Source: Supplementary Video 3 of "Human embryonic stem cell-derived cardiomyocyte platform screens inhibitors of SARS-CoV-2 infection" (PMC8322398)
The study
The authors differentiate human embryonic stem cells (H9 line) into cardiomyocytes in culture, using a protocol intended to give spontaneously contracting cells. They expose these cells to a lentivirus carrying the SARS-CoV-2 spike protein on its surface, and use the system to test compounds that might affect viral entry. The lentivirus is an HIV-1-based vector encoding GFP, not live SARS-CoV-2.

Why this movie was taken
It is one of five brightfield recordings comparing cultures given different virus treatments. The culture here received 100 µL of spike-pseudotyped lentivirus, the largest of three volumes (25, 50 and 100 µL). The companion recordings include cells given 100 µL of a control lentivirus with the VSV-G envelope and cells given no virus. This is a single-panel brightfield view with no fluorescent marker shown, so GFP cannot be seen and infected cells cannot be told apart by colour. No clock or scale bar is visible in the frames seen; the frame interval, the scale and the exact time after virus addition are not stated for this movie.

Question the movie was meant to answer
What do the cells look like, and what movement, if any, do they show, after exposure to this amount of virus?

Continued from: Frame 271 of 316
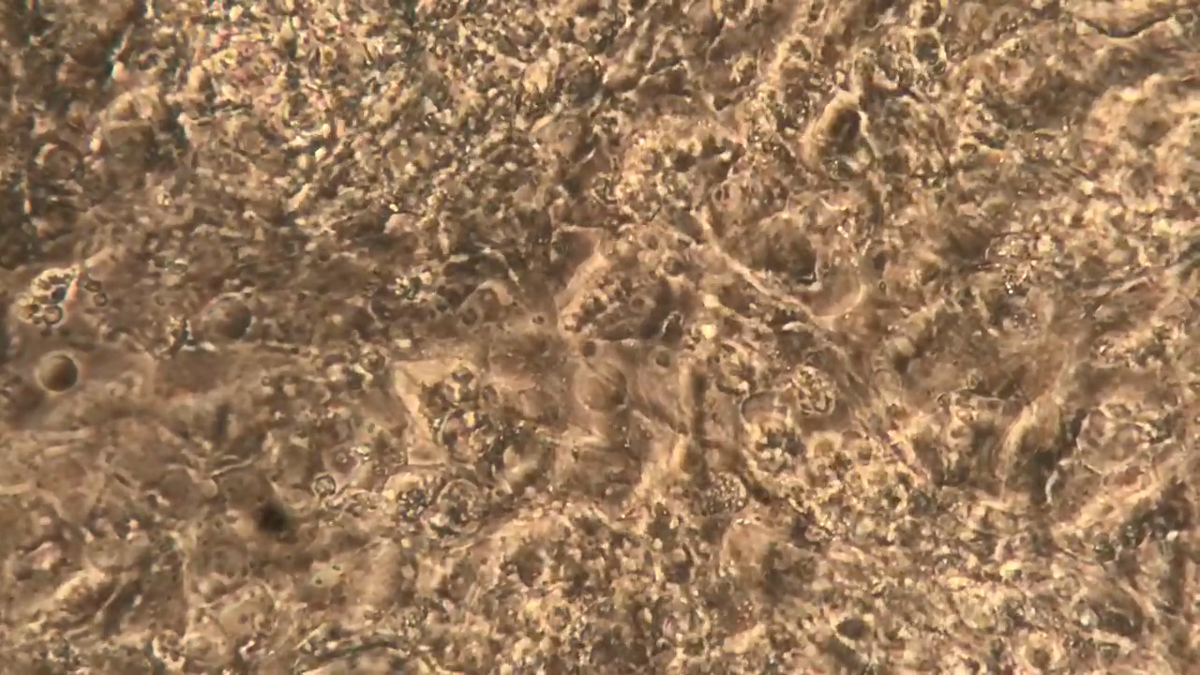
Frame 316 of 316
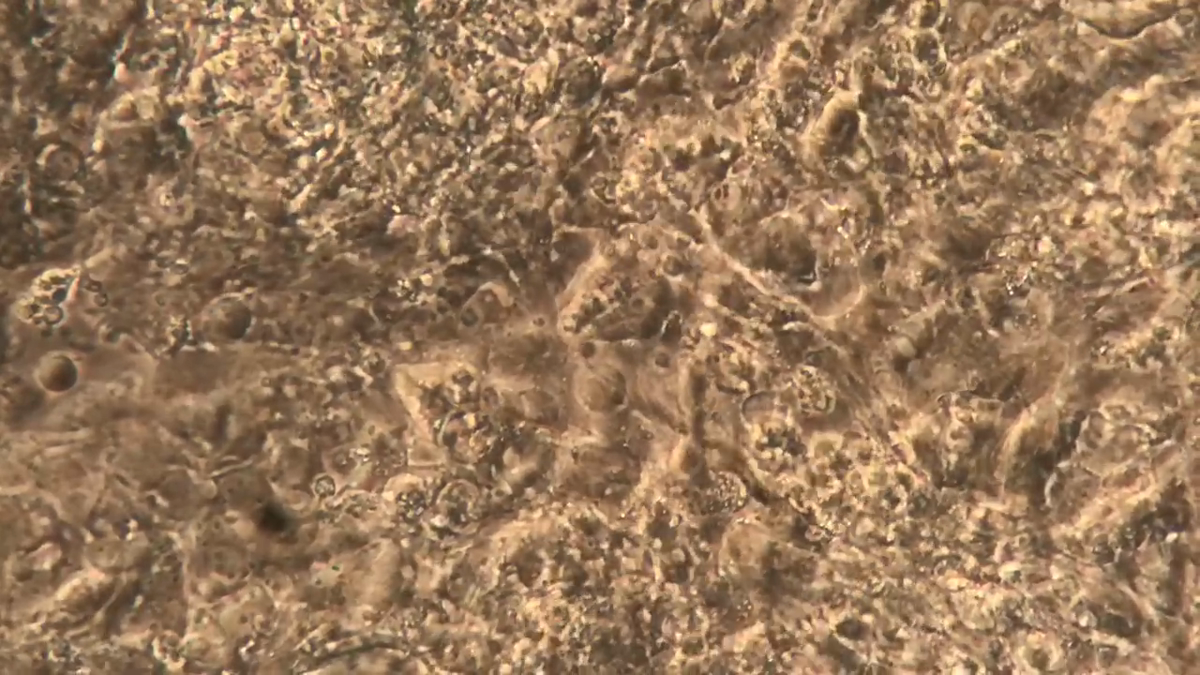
The sheet completes another beat and ends the recording at rest, with no visible loss of contraction. The bright body beside the central strands lies still for two frames, jumps away within about one frame, stays displaced for about three, then is nearly back two to three frames later. The large round cell at the far edge of the flatter cells barely moves.

The pull is similar in direction and size to earlier beats, suggesting that each action potential recruits much the same cells. Patchy conduction or alternating calcium release would probably make it vary, yet all 34 pulls in the recording come 9 or 10 frames apart and keep the same average size from start to end.

The frame 271 layout is restored, without obvious detachment, blebbing or fusion. In other work, cardiomyocytes made to express spike fuse with neighbours (PMC8610601) and often beat irregularly (PMC9994677); here the vector encodes GFP, so transduced cells should not keep making spike. Beating therefore persists in this field after exposure, but it shows neither viral entry nor absence of harm, and rate and strength need the controls.

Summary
Cardiomyocytes in this stem-cell-derived sheet contract repeatedly without visible stimulation, pulling neighbouring cells and matrix with them. The first visible pull starts between frames 3 and 4; the centre is nearly back at rest by frame 10. The same fast pull and slower return then repeats to frame 316: 34 beats, 9 or 10 frames apart, with no missed beat and no loss of average size. About nine tenths of the field moves with each beat. The crowded cells beyond the vesicle clusters move furthest, and the flatter cells slide toward the centre about two frames late.

The usual mechanism is spontaneous depolarisation, calcium entry and release, and sarcomere shortening, followed by calcium removal and elastic recoil. None of these was measured. The tissue just below the central strands is stretched during each pull, while tissue on the side opposite the flatter cells shortens by a few per cent, so the central cells are probably cargo rather than the motor. The large round cell beside the flatter cells barely moves within a beat, so shaking of the dish does not explain the motion; a slow drift carries it and the sheet together. No new blebbing, detachment or fusion is visible.

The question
After 100 µL of spike-pseudotyped lentivirus, the cells form a dense, uneven, attached sheet with many refractile bodies and vesicle clusters, and most of it moves in a regular beat. The movie answers the descriptive question clearly: frames 3–10 show one beat and the rest of the recording repeats it.

It answers only partly whether exposure affected the cells. The companion fields also beat regularly: about every 9.4 frames with 25 or 50 µL of spike virus, 9.9 with the VSV-G vector and 10.6 with no virus, against 9.25 here. With one field each and no stated frame rate, these small differences cannot be assigned to virus. The no-virus and VSV-G fields also contain round or refractile bodies, so such bodies need not be spike damage. There is no pre-exposure view, and true rate, force, transduction and viral entry are unknown.

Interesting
The rhythm is nearly uniform, with no missed or alternating beats. This suggests a stable pacemaker and reliable calcium cycling. In other work, cardiomyocytes made to express spike often beat irregularly (PMC9994677), but cells given this vector should not keep making spike. I am confident of the regularity at this frame resolution, less so of its cause. Timed calcium or voltage imaging, with funny-current or calcium-release blockers, would test it.

The centre and the opposite edge are pulled together, but the flatter cells follow about two frames later. They may be electrically coupled with slow conduction, or be soft tissue dragged passively. I am confident of the lag but unsure of the mechanism. Optical mapping with a gap-junction blocker, then with a myosin inhibitor to stop motion, would separate these.

Vesicle clusters ride through every beat, including the one at the far edge of the flatter cells, while the round cell next to it hardly moves. The clusters may be vacuolated living cells or debris attached to the sheet, and the round cell may be only loosely attached. I am confident of the contrast, but the cell identities are guesses. Troponin, vimentin and viability staining of the same field, with GFP imaging, would test them.

